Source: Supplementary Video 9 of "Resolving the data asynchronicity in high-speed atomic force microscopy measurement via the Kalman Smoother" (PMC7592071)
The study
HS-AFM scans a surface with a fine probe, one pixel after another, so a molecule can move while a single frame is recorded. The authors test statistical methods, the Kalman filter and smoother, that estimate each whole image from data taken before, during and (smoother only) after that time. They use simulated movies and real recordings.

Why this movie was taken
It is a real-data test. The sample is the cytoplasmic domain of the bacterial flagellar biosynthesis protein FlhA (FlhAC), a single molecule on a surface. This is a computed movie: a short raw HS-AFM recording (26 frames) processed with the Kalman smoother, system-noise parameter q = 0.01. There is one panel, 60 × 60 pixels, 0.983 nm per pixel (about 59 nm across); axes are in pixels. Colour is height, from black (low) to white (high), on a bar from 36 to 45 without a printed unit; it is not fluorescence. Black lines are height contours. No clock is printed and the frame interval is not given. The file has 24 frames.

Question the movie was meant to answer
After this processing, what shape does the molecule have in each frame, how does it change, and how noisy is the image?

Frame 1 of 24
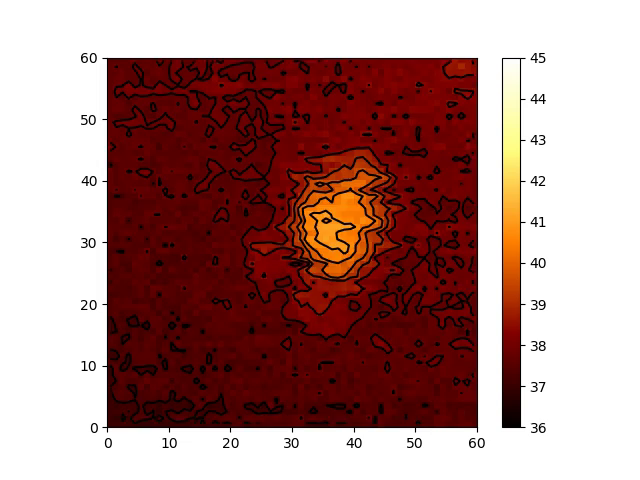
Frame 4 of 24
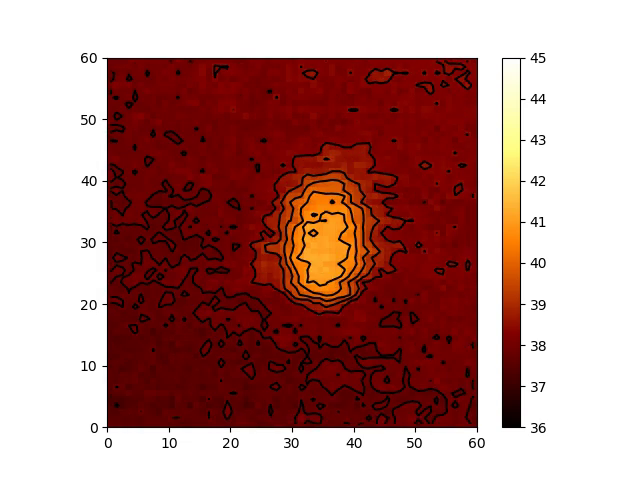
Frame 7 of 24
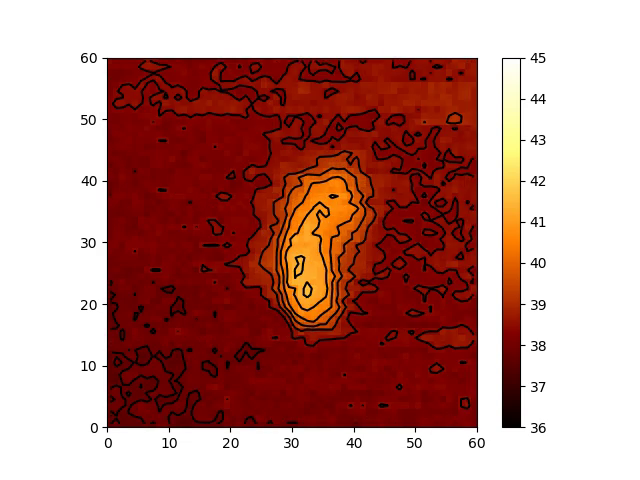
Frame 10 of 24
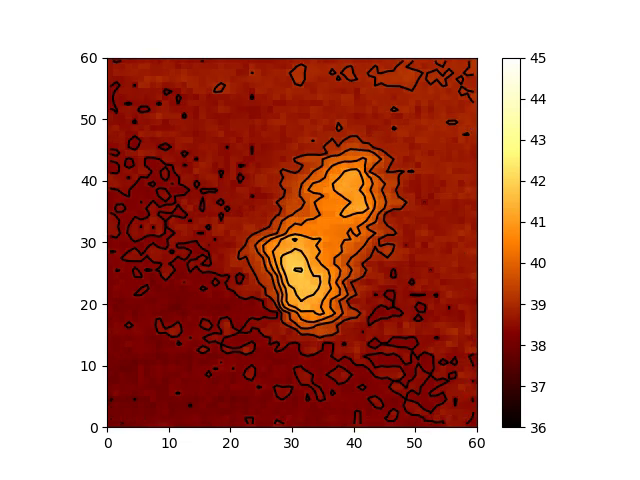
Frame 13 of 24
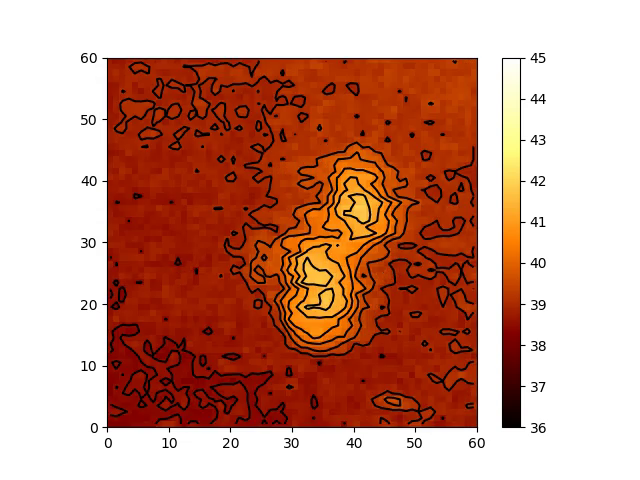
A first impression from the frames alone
FlhAC cycles between packed and extended shapes instead of opening once. Seen: the particle goes from a compact dome (frames 1-4) to a bent body (6-8), two joined lobes (9-14), a closer form with a brief stretch (15-17), a compact ridge (18-19), and two lobes again (23-24). My earlier comparison with single unprocessed scans gave lengths of about 21-24 nm when packed, 30 nm when extended and 36 nm in one scan, so smoothing does not create the extremes. Established knowledge: FlhAC has open and closed domain arrangements. Inference: the returns suggest reversible exchange, but the length change may be too large for known domain shifts, so a flexible terminal segment or two touching molecules must be considered.

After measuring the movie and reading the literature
Flagellar export protein repeatedly lengthens and shortens
In the one recording available, raw and processed, one FlhA particle goes back and forth between a compact shape about 20 nm long and a two-lobed shape about 28 nm long; this fits open–closed motion already published for this protein, but the lobes look further apart than one hinged molecule should easily allow.

FlhA is a subunit of the bacterial flagellar export gate; its cytoplasmic part, FlhAC, has two lobes on a flexible connection. The cause of what follows cannot be settled here: there is one particle in one recording, with no trace/retrace lines, no locked mutant and no volume standard.

The reversible shape change is real. I rebuilt and flattened the heights. In S9 the length is about 18–19 nm in frames 1–4, 26–29 nm in 8–14, 22–23 nm in 18–22 and 24–25 nm at the end, while lobe spacing goes from about 8 to 12–14.5 nm and back to about 10 nm. Raw S8 shows it too: 9 of 24 frames exceed 25 nm, in separate bouts. Noise moves a length by about 0.5 nm. S9 alters the story, because each frame is roughly the average of two raw scans: raw frame 1 is extended although S9 frame 1 is compact. Lengths are spread continuously; states and a regular cycle are not shown.

Is it conformational? Height stays nearly constant and width narrows as length grows. Lobe spacing is weakly correlated between scans (p = 0.02), but length is not significantly so (p = 0.09). Rigid particles that jump and rotate under a simulated raster never gave 9 long frames (0 of 480 runs), though 10 of 480 gave a frame as long as jagged raw frame 17. Motion probably exaggerates some frames but is unlikely to explain them all. Processed centralspindlin keeps its lobe spacing, a weak control.

Size counts against a single hinged molecule. A blunt tip hardly separates lobe centres: 14 nm needs about 14 nm of true spacing. The monomer model in Fig. 10C has lobes about 7 nm apart by my estimate, against 11.5 nm measured. Volume also rises with length. Two touching molecules remain possible (25%); monomers in solution do not settle what sat on the surface.

The source shows four frames, names the two lobes and rotated the linker to fit frame 24, but I found no length trace or mention of returns. The biology is in print: AFM-Fold reports back-and-forth open–closed motion in 159 FlhAC frames of the same format, with unusually open shapes, and simulations propose cyclic motion. The finding is correct but known. What is left is whether the very open shapes belong to one molecule.

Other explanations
1. Two touching FlhAC molecules changing spacing: 25%. For: fitted spacing of 12–16 nm and an image larger than the overlaid monomer; dimer models at 6–13 nm spacing give comparable sizes. Against: wild-type His-FlhAC is a monomer in solution by gel filtration; the source and AFM-Fold call the particle a monomer. Oligomeric state on the surface is untested.
2. Motion during the scan stretching a rigid particle: about 7% as sole cause, but a likely contributor. For: the long axis is near the slow scan axis in most frames; the centre moves with SD 2.9 nm per frame, up to 6.7 nm; raw frame 17 is jagged, and a length of 33 nm or more arose in 10 of 480 rigid simulations. In milder confined-diffusion simulations one run reached 6 long frames. Against: 0 of 480 runs reached 9; length does not follow centre movement (r between -0.03 and -0.21). The simulations cover chosen settings, not every motion.
3. Flexible N-terminal linker or partial unfolding: about 5%, untestable here. Both lobes fit heights near 2–3.5, which disfavours a thin tail alone.
4. Smoother artefact, noise or display drift: about 1%; raw S8, noise test and flattening exclude it.

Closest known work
Nearest: PMC13507418 (AFM-Fold, opened): 159 consecutive HS-AFM frames of monomeric FlhAC, 59 x 59 nm, 60 x 60 pixels, 66 ms per frame; oscillation between open and closed domain distances, positive autocorrelation up to 400 ms, unusually open forms, and a warning about scan-time averaging. Same: protein, image format, reversible opening and closing. Differs: model-based domain distances, not raw length and lobe spacing. That it contains this recording is inference from the format. Left as new: only the model-free lengths and the observation that lobe spacing looks too large for the overlaid monomer.
PMC9431611 (opened): cyclic open–close motion from simulation and mutants; no imaging seen.
PMC8166844 (opened): wild-type His-FlhAC is a monomer in solution; a linker mutant is more compact.
PMC10965912 (opened): HS-AFM of FlhAC rings.
PMC8323932 (opened): FlhAC monomer movie used for noise analysis, ring image for fitting.
PMC9833559 and PMC13126631 (opened): no match for FlhA. The original HS-AFM papers were not found in the open collection.

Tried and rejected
Smoothing artefact: rejected, raw scans show the swings. Baseline drift: removed by flattening. Pixel noise: about 0.5 nm. Stretch tied to centre motion: no correlation. Rigid diffusing particle: mean at most 3.7, most extreme 6 long frames. Rigid jumping and rotating particle: 0 of 480 runs reached 9, though frame 17 alone could be stretched. Blunt tip inflating spacing: about 2 nm at 7 nm true spacing, almost none at 14 nm. Two particles each as large as the compact form: disfavoured because volume rises only modestly. Discrete states or a period: not testable in 24 frames.

